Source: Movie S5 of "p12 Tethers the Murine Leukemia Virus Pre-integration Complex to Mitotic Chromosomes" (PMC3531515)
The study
The authors label the MLV pre-integration complex (PIC, which carries the viral DNA) with fluorescent p12, a viral Gag protein, and follow it in living cells to learn what p12 does.

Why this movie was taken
To compare PICs with different p12 mutations. Green dots are GFP-p12-labelled PICs; red is RFP-histone H2A (chromosomes), except in D. U/R cells are human U2OS cells expressing the mouse MLV receptor. Parts, apparently shown one after another behind title cards: A, interphase, and B, mitotic U/R cells with PM14 (lethal alanine-block mutant); C, mitotic mouse NIH3T3 cells with PM14; D, U/R cells arrested in mitosis with 2ME2, PM14 (green) plus wild type (mCherry, red), chromosomes blue (Hoechst); E, mitotic U/R cells with S(61,65)A (lethal); F, the same with added M63I, which allows replication. Imaged about 12 h after infection (stated for A and B); 0.4, 0.4, 1.2, 0.8, 1.2 and 1.2 frames per second for A-F. The printed clock appears to be per part. Circle and arrowheads were added by the authors. Scale bar 10 µm.

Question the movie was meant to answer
How do PICs with each p12 version move, and where are they relative to the chromosomes?

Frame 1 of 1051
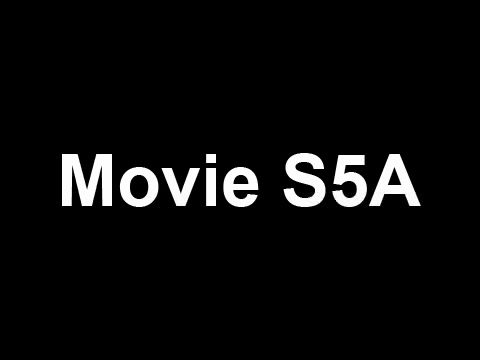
The system is a murine leukemia virus infection caught between entry and integration. From other work, after fusion the viral core enters the cytoplasm, its RNA is reverse transcribed, and the resulting DNA travels with integrase, capsid and p12 as a pre-integration complex (PIC). MLV PICs are thought not to cross an intact nuclear envelope; they wait for mitosis to dissolve it, which is why this virus infects dividing cells. Microtubule motors, mainly dynein, probably carry the complexes inward in interphase. Once the envelope opens, a PIC still needs some way to stay with the chromosomes, or the re-forming daughter nuclei could exclude it.

The experiment asks whether p12 helps at that step. GFP-p12 marks the particles and RFP-H2A the chromatin, so a PIC held by chromosomes should move with them, while a free one should keep travelling through the cytoplasm. The mutants test this: PM14 and S(61,65)A block replication, and M63I restores it to the latter.

No cell is visible yet: this is the title card for part A, PM14 in interphase U/R cells about 12 h after infection. That part should show whether the mutant PICs still move through the cytoplasm before mitosis, and so whether any defect lies later.

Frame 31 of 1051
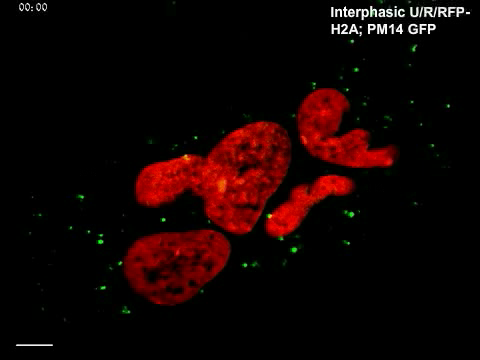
The infected U/R cells are in interphase: H2A chromatin is decondensed inside smooth-edged nuclei, with dark gaps that are probably nucleoli. Some nuclei are lobed or elongated, not unusual for a cancer-derived line, and none has condensed chromosomes, so the envelopes should be intact. PM14 particles lie almost entirely outside the chromatin, scattered through what must be cytoplasm (the cell edges are unlabelled). That is what a closed envelope predicts for an MLV PIC, and it shows that the p12 mutation does not stop labelled particles from entering cells and persisting to about 12 h.

A few particles sit against nuclear margins, perhaps delivered there by dynein. A brighter patch over the large central nucleus overlaps H2A, but a particle above or below the nucleus could look the same, so it is not evidence of entry. Brightness varies between dots, possibly from clustering or differing p12 content. At clock zero, motion cannot yet be judged.

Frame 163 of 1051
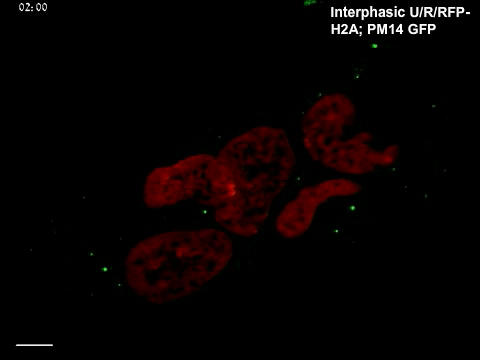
PM14 particles stay in the interphase cytoplasm, and many of them keep moving. Over two minutes the pattern of dots around the nuclei is largely reshuffled, while the nuclei shift only slightly and keep their shapes. Motion this uneven would fit microtubule motor transport with pauses, though I cannot link individual dots across these intervals well enough to give speeds or show directed runs. A dot beside the bent, narrow nucleus holds its place almost throughout, perhaps docked or trapped there. None can be seen crossing into chromatin, so the nuclear envelopes still appear to be a barrier.

The patch over the central nucleus moves with it and persists in the H2A signal after its GFP component fades, so it is probably dense or overlapping chromatin rather than mainly a particle. Dots also become fewer, but H2A dims too, so bleaching or focus drift explains this better than PIC loss. PM14 therefore does not freeze particles in interphase; any defect in chromosome attachment must be tested in mitosis.

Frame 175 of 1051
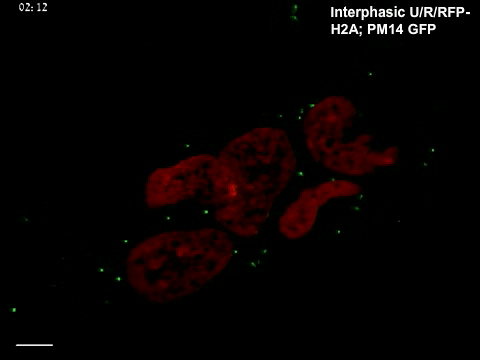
PM14 particles keep behaving as a mixed population in the interphase cytoplasm: over these 12 seconds some stay almost in place while others shift or come and go. A dot below the central nucleus and one beside the bent nucleus barely move, so they are probably tethered or paused. Between the central and lobed nuclei, what may be one particle touches the central nucleus's margin, then sits a couple of micrometres away seconds later, without entering chromatin. That pace would suit motor transport, but with one brief, uncertain track, diffusion or a switch between particles cannot be excluded.

Several dots appear suddenly beside the lobed nucleus, and a group below the central nucleus shows up, vanishes and returns. Particles probably move through the focal plane, or focus itself shifts. This recovery in number weakens bleaching as the reason for the earlier decline in dots and argues against PIC loss. The nuclei remain intact and essentially still, so particle movement is independent of nuclear movement.

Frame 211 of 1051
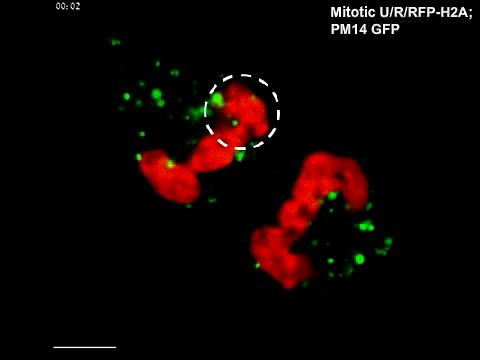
The infected U/R cell is now a different one, late in division: two separate, compact H2A masses, each bent with its hollow side facing away from its sister, look like late anaphase or telophase daughter chromosomes. Compared with the interphase nuclei, the chromatin is dense, and the envelope has presumably opened and may already be re-forming, though no envelope marker shows this.

Most PM14 particles nevertheless lie off the chromatin. They gather on the polar side of each set, especially in the hollow of one, while the space between the sisters is nearly empty. Centrosomes normally sit on that polar side, so dynein may have carried particles toward microtubule minus ends; exclusion from the midzone could contribute. A few dots touch or overlap chromatin, including within the authors' circle, but overlap in one image could mean only lying above or below it. Whether these are held must be judged from their movement; so far, opening the envelope has not gathered most PM14 particles onto chromosomes.

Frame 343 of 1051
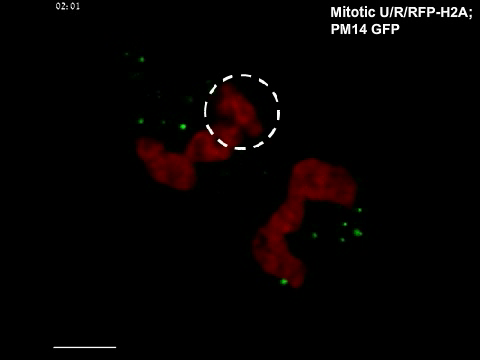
PM14 particles keep moving around the dividing U/R cell's chromosomes without building up on them. Over two minutes the two H2A masses stay compact and barely separate further, holding about 20 µm between their centres, so chromosome segregation is probably nearly over. Most of the surrounding dots are nevertheless reshuffled, and those at chromatin edges usually appear only briefly, as expected if p12 lacking its normal sequence tethers the PIC poorly.

Not every contact is short. A dot overlapping the outer lobe of one set stays within about half a micrometre while fading over some 30 seconds. Inside the circle, signal remains in the notch of the chromatin until about 77 seconds, though it wanders by about a micrometre and a second dot briefly joins it near 30 seconds. A diffuse patch at the margin there also persists. These particles could be weakly bound, trapped in a fold, or lying just above or below the chromosomes. H2A dims too, so bleaching or focal drift probably explains part of their fading.

Several particles visit the space between the sisters, notably around 40 seconds, which weakens my earlier suggestion of midzone exclusion, but most off-chromatin dots remain on the polar sides.

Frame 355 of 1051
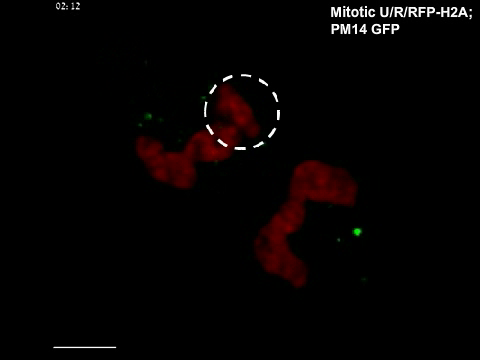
PM14 particles make only short contacts with the chromosomes in this stretch, and the lasting signal in the circled notch is gone. Over these 11 seconds both H2A masses are nearly motionless, so the movement is the particles' own. The particle at the tip of one set's chromatin is gone within about two seconds. At the circled lobe, one appears beside the chromatin and seems to touch its edge about two seconds later, and a faint dot then overlaps the chromatin, but neither remains. Release is what an untethered PIC would do, although leaving the focal plane would look the same.

The steadiest particle is off the chromatin, on the polar side of the other set. It holds its place and brightens from an irregular patch into one compact spot as neighbouring dots fade or vanish. Particles may be clustering there, perhaps near the centrosome, or it may simply be coming into focus; no merger can be followed. Its strong signal also argues that bleaching alone does not explain the other losses.

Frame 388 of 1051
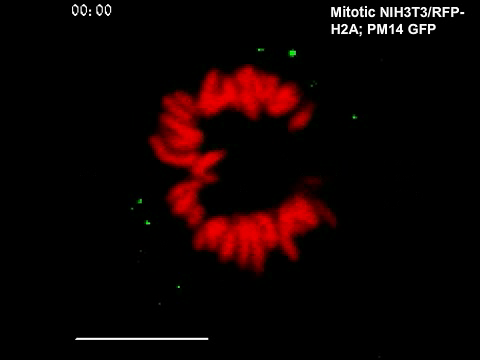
PM14 particles are now seen in a mouse NIH3T3 cell, MLV's natural host species, so this part tests whether the weak chromosome contact seen in human U/R cells was due to a mismatch between virus and host. This cell is earlier in mitosis: its condensed chromosomes form an open ring with arms pointing outward, as in a prometaphase rosette or a metaphase plate seen nearly along the spindle axis. The empty centre is probably occupied by spindle microtubules. The nuclear envelope has presumably broken down, so it should no longer be what keeps particles out.

Even so, every clear PM14 dot lies outside the ring, most of them roughly 2 µm or more from the nearest chromosome, with none on the arms or in the centre. That fits a tethering defect that is not specific to human cells. In this view, however, the spindle poles lie above and below the focal plane, so particles gathered there would be missed. At clock zero, their movement cannot yet be judged.

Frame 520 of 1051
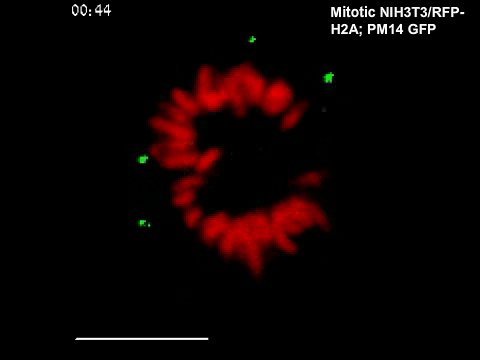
PM14 particles in the mouse cell touch the chromosomes but do not accumulate on them. Over 44 seconds the chromosome ring keeps its place with only small changes in its arms, and no anaphase begins, so the reshuffling of dots reflects the particles themselves. One dot comes near the arm tips at about 7 seconds and is soon gone, and another rides the ring's outer edge for about 5 seconds around 20 seconds.

A brighter particle stays longer: it appears beside the outer arm tips at about 14 seconds, touches or hugs their edge while shifting nearly 2 µm along it, and vanishes at about 25 seconds. Weak contact, confinement beside the arms or chance proximity could each explain that stay. Release would fit p12 that cannot hold on, though leaving this thin focal plane would look the same.

The longest-lasting particles are off the chromosomes. One sits about 2 µm outside the ring for the whole 44 seconds and another for about 30 seconds, perhaps paused on microtubules or caught among cytoplasmic membranes. The ring's interior shows only a few faint, momentary specks; packed spindle fibres may limit entry. A simple species mismatch therefore looks less likely.

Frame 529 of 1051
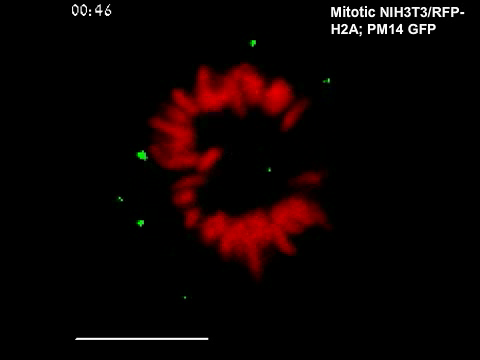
PM14 particles sit close to mitotic chromosomes without visibly attaching to them. Over about two seconds the chromosome ring is still, and the four brightest dots each wander only about 0.3 µm. Such confinement suggests local tethering or crowding rather than motor-driven runs, though two seconds is short. The dot just off the outer arm tips is the telling one: it stays within about a micrometre of chromatin with no envelope expected between them, yet does not settle on it. Proximity alone therefore seems insufficient for capture here, as expected if mutant p12 lacks a chromatin-binding function.

A fainter dot appears between the two particles on that side, then one is seen nearly 2 µm farther from the ring. If it is the same particle, that pace would suit motor transport, but a second particle entering focus is equally possible. A tiny speck inside the ring appears only at the end, too briefly to show spindle entry.

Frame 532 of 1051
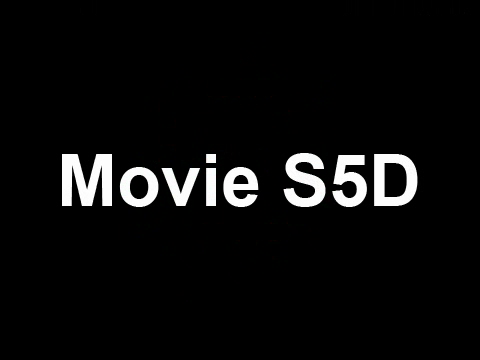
In the mouse cell, a PM14 particle sits beside mitotic chromosomes and then leaves without being captured. The bright dot near the outer arm tips is nearly gone about a second later, while the chromosomes are still and no signal appears on them. It probably left the focal plane, since bleaching should not spare neighbouring dots, one of which brightens. This weakens my suggestion that the dot was locally confined. The speck inside the ring also vanishes, so it gives no evidence of spindle entry.

Part D now begins, with no cell visible yet. It puts wild-type and PM14 particles in the same arrested U/R cell, so differences in cell type, mitotic stage or envelope state cannot explain a difference between them. In other work, 2ME2 disrupts spindle microtubules, so the arrest should also limit motor transport. If p12 tethers PICs, wild-type particles should sit on the Hoechst-stained chromosomes while PM14 stays off them.

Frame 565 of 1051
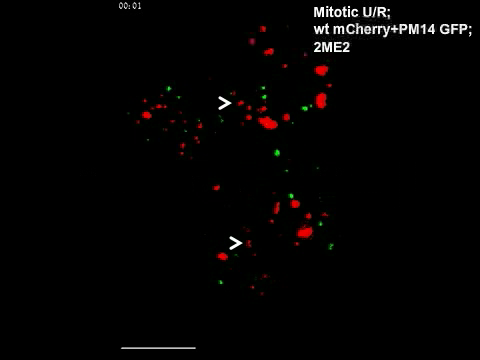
Wild-type and PM14 particles now share the same arrested U/R cells, and they stay distinct: almost every dot carries either the mCherry or the GFP label. The two viruses therefore seem to have delivered separate particles that rarely sit together, so each p12 version can be followed independently. Both have reached the same regions, which argues against a gross failure of PM14 to enter.

Wild-type dots are more numerous and form loose groups, including one about 10 µm across with a few small PM14 dots among them. Such grouping would fit attachment to a shared chromosome mass, but Hoechst-stained chromatin is not visible here, so the groups could equally be cytoplasmic. The arrowheads mark small wild-type dots, probably individual PICs. Several much larger mCherry bodies, up to nearly 3 µm long, are more likely aggregates or virions in endosomes. Label brightness and dose may also differ, so the numbers say little about p12 function. At one second, tethering cannot yet be judged from movement.

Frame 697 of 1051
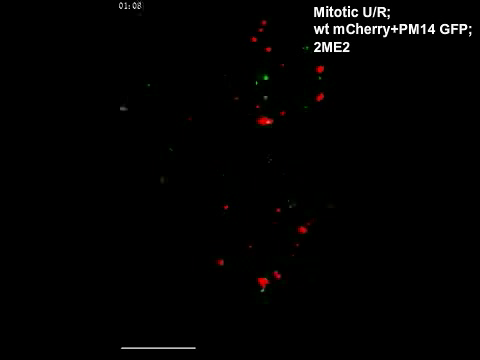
The marked wild-type particles behave as if anchored. Over more than a minute the one in the lower group stays within about half a micrometre, and the one in the upper group shifts about 1 µm, mostly at 15–25 seconds together with a large neighbouring body, as if both were carried by one structure. That is expected of PICs tethered to arrested chromosomes, but no Hoechst signal is visible to confirm the attachment site, and the large bodies are equally still.

PM14 dots are more mobile as a population. Early in the part, about nine in ten wild-type dots, but only about half of PM14 dots, have a same-label dot within 0.4 µm one second later. The exceptions matter: two PM14 dots in the upper group stay almost throughout and shift about half to 1 µm as the wild-type structure does. They may be weakly bound or trapped beside it. Since both viruses share the same drug-treated surroundings, general immobility cannot explain the overall contrast; p12-dependent tethering probably can. With spindle microtubules presumably disrupted, PM14 movement may be diffusion or residual transport.

The 10 µm wild-type group changes its pattern and largely fades, weakening my suggestion that it marks a chromosome mass. Bleaching or focus drift could explain the fading, and late dots lose colour, making their identity uncertain.

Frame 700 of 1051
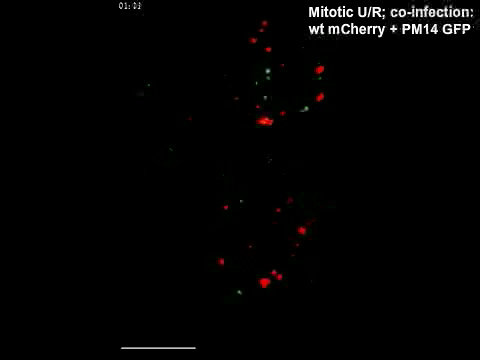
The wild-type particles stay anchored while many of the pale or GFP-bearing dots around them rearrange. In this very short step, almost every mCherry dot keeps its place and its neighbours, shifting by no more than about 0.3 µm. One spot in the lower group separates more clearly into two. That is expected if intact p12 holds PICs on a shared, slow-moving structure, presumably the arrested chromosomes, but with no Hoechst signal visible the binding site remains inferred.

A bright PM14 dot in the upper group gives way to pale dots, and pale dots elsewhere appear or vanish, including one seen only briefly near the lower group. Diffusion through the focal plane would explain this, but washed-out colour leaves their p12 version uncertain. Two weaker PM14 positions in the upper group remain occupied. Some late faint dots may be compression remnants, but these two were clearly labelled earlier in the part, so a few PM14 particles probably do stay put there.

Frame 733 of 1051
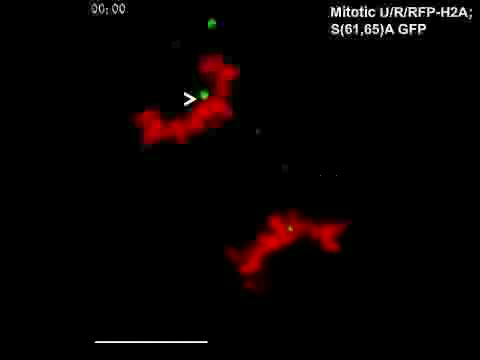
The infected U/R cell, now in part E, is in late anaphase or telophase. Its sister H2A sets lie about 15 µm apart, each bent with its hollow toward its presumed spindle pole, so the envelope should have opened recently, although no marker shows whether it is re-forming.

The particles carry S(61,65)A, a far narrower change than PM14's alanine block. From other work, p12 is phosphorylated mainly at serine 61, so losing these serines may remove a charge or shape needed for binding.

The arrowhead marks a particle against the chromatin in one polar hollow, where dynein could also deliver it without any tether. Another lies nearly 3 µm beyond that set's tip, clearly free of chromatin, and a small dot overlaps the other sister, either bound or just above or below it. Contact alone cannot separate capture from a passing encounter. At clock zero, the test is whether the marked particle stays with the chromosomes or leaves, as PM14 particles seemed to do.

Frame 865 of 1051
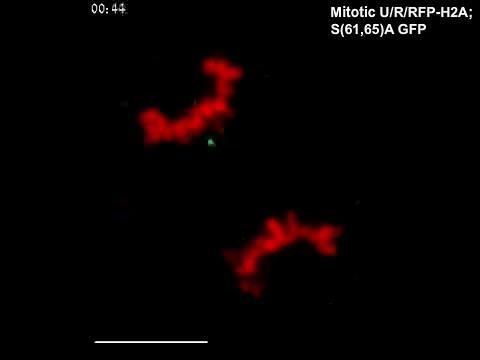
S(61,65)A particles reach the chromosomes and linger but are not held at one site, so changing just these two serines is apparently enough to weaken retention. The H2A sets barely move over 44 seconds, so the particles move independently. The marked particle hugs the chromatin in the polar hollow for about 20 seconds, sliding roughly 1.4 µm along its edge by about 15 seconds and then back again, and is lost at about 21 seconds. The dot overlapping the other sister is gone within 7 seconds.

A dot then reappears in the same hollow at about 26 seconds, closes on the chromatin edge by 28 seconds and is lost a second later. Another is at the edge from about 36 to 37 seconds. If these are the same particle, weak or repeated binding, or confinement in the hollow, remains possible. At about 29 seconds almost no particles are visible although the chromatin stays sharp, so particles probably pass through a thin focal plane and disappearance alone does not prove release. On the side facing the other sister, dots come and go about 1 µm off the chromatin, and one overlaps it for a second or two around 40 seconds without staying.

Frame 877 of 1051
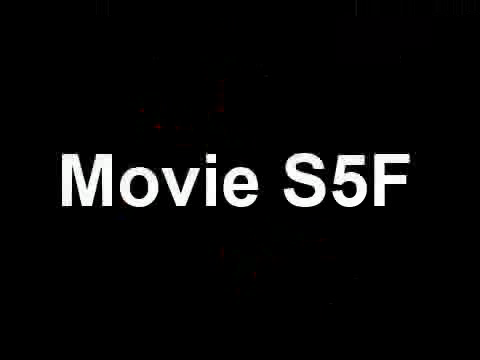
The last visible S(61,65)A particle disappears from between the sister chromosome sets without being captured. It had sat about 1 µm from chromatin, yet it is gone within about two seconds, while both H2A sets stay still and no dot appears on either. A particle bound to chromosomes should have remained with them, but this one was never clearly attached, and its sudden loss is more likely an exit from the focal plane than a release. It adds only modest support for weak retention. A co-infection caption flashes over the same chromatin just before the cut and is probably misplaced, so I do not read it as a new cell.

Part F now begins, with no cell visible yet. M63I lies between the two missing serines and restores replication without restoring them. If chromosome tethering is the lost function, these particles should stay on chromatin. That would suggest that M63I supplies binding another way, and that phosphorylation at those serines is not strictly required.

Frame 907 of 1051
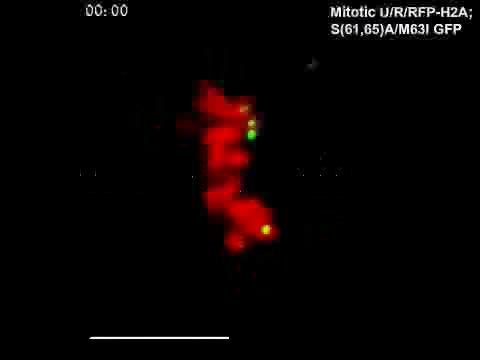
S(61,65)A/M63I particles sit on or against the mitotic chromosomes at the first time point, as expected if M63I restores p12's ability to hold the PIC on chromatin. This U/R cell carries one dense H2A band, about 12 µm long and uneven along its edges, probably a metaphase plate seen nearly edge-on, so the envelope should be open. One particle overlaps chromatin near one end of the plate. Two or three more line the same face near the other end, the brightest at the very margin, where it could be touching rather than attached.

Only one faint, pale spot lies free, about 5 µm from the plate, unlike the many free particles seen with PM14. In this view the spindle poles should lie on either side of the plate, so particles gathered there could be seen if in focus. Still, there are only a few dots, and overlap could mean lying above or below the chromosomes. Retention must be judged by whether they stay.

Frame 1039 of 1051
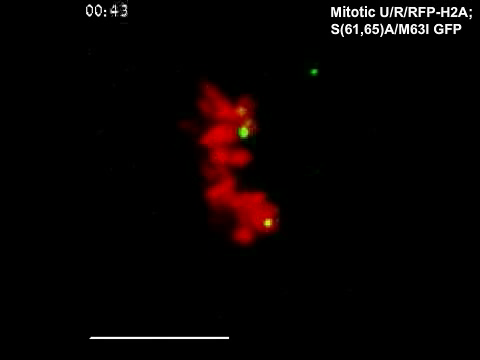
S(61,65)A/M63I particles stay with the mitotic chromosomes for the whole 43 seconds, unlike most PM14 and S(61,65)A particles, which moved off or were lost. The particle at one end of the plate keeps its place on the same chromatin lobe, and both shift about half a micrometre together, which a particle merely floating above or below would be unlikely to do. At the other end, the group of three stays together; the brightest edges about 0.6 µm inward, so it probably follows a flexible chromosome arm or slides locally while held. The other two dim, probably from bleaching or focus, without leaving.

M63I therefore probably restores tethering without the two serines, perhaps by giving p12 another way to contact chromatin. The one free particle, nearly 5 µm from the plate, also barely moves, so stillness alone does not prove chromosome binding. Anaphase has not begun, so delivery into daughter nuclei is not shown.

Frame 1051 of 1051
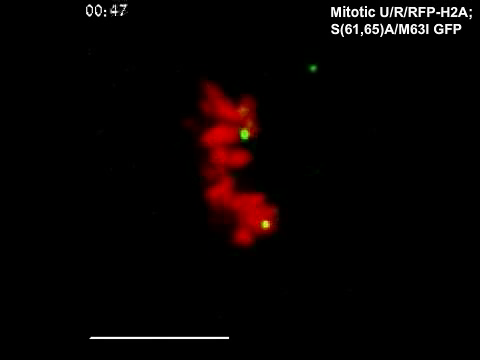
The S(61,65)A/M63I particles are still held on the metaphase chromosomes when the movie ends. Over these last four seconds the plate keeps its shape, and the particle on the end lobe and the group of three at the other end shift by no more than about 0.2 µm. The free particle drifts only slightly more, about 0.3 µm, so this short stretch adds little. The stronger evidence remains the lasting contact across the whole part.

Together, the parts support p12 as a tether that keeps the PIC with chromosomes until the nucleus re-forms around them. Later work found that capsid reaches mitotic chromatin only when p12 can bind it; isolated wild-type p12 did not bind detectably, but M63I made it bind nucleosomes directly (PMC6021111). One caution is that S(61,65)A was seen in late anaphase or telophase but its M63I version in metaphase, so a returning envelope or changed chromatin could contribute to that contrast. Stage alone is unlikely to explain it, because wild-type particles in the same paper's Movie S2 stay on the chromosomes of a late-dividing U/R cell.

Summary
An MLV PIC needs an open nuclear envelope and then a hold on chromatin, so that daughter nuclei enclose it; p12 appears to supply that hold. Times are each part's own clock. In interphase (A, just over 2 min), PM14 particles moved through the cytoplasm and none visibly entered the nuclei, so this mutation does not block entry or movement. In a late-dividing human cell (B, about 2 min), PM14 particles gathered mostly on the polar sides of the chromosomes and most contacts were brief, though one lasted about 30 s and signal in the circled notch persisted to about 77 s. In a mouse cell (C, about 45 s), they stayed outside the chromosome ring; the longest stay at its edge was about 11 s. In arrested cells (D, just over 1 min), marked wild-type particles stayed put while most PM14 dots reshuffled, apart from two that stayed among the wild type. An S(61,65)A particle (E) hugged chromatin for about 20 s, sliding along it, and was lost at 21 s. With M63I added (F), particles stayed on metaphase chromosomes through 47 s, probably because tethering was restored.

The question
The movie answers it partly. PM14 moves through the cytoplasm in interphase and stays mostly off mitotic chromosomes, usually touching them briefly (frames 31–355, 388–529). About 14% of PM14 dots in B and about 1% in C overlapped chromatin, against about 80% for wild type in a late-dividing human cell and 73% in a mouse cell in the paper's Movie S2. S(61,65)A also leaves, though one contact lasted longer (733–865). S(61,65)A/M63I remains on chromosomes and shifts with them (907–1051), with about 80% of detections overlapping chromatin, the clearest evidence of tethering here. Wild type looks anchored (565–700), but no Hoechst signal was visible, so its attachment in this movie is inferred. Few particles, one cell in most parts, thin focal planes and different mitotic stages in E and F limit the comparison. The movie does not show particles being enclosed in daughter nuclei or integrating.

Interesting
1. PM14 particles collected on the polar side of separating chromosomes (frames 211–355), possibly carried by dynein toward centrosomes. Position is clear, cause uncertain; this is one cell. Labelling centrosomes and microtubules, and inhibiting dynein acutely, would test it.

2. Some mutant particles lingered at chromatin: PM14 signal stayed in one notch for over a minute (211–295), and an S(61,65)A particle slid about 1.4 µm along the edge and back before it was lost (733–797). Some weak binding may remain, or folds and the polar hollow may simply confine them. Confidence is low. Fast 3D tracking could compare dwell times with wild type and non-binding beads of similar size.

3. One S(61,65)A/M63I particle stayed almost still nearly 5 µm from the plate (907–1051). It may be held on membrane or cytoskeleton, or be an immature or trapped virion. Its stillness is fairly clear, its identity unknown. Markers for endosomes, capsid and viral DNA could tell whether it is a true PIC, and longer imaging whether it ever reaches chromosomes.

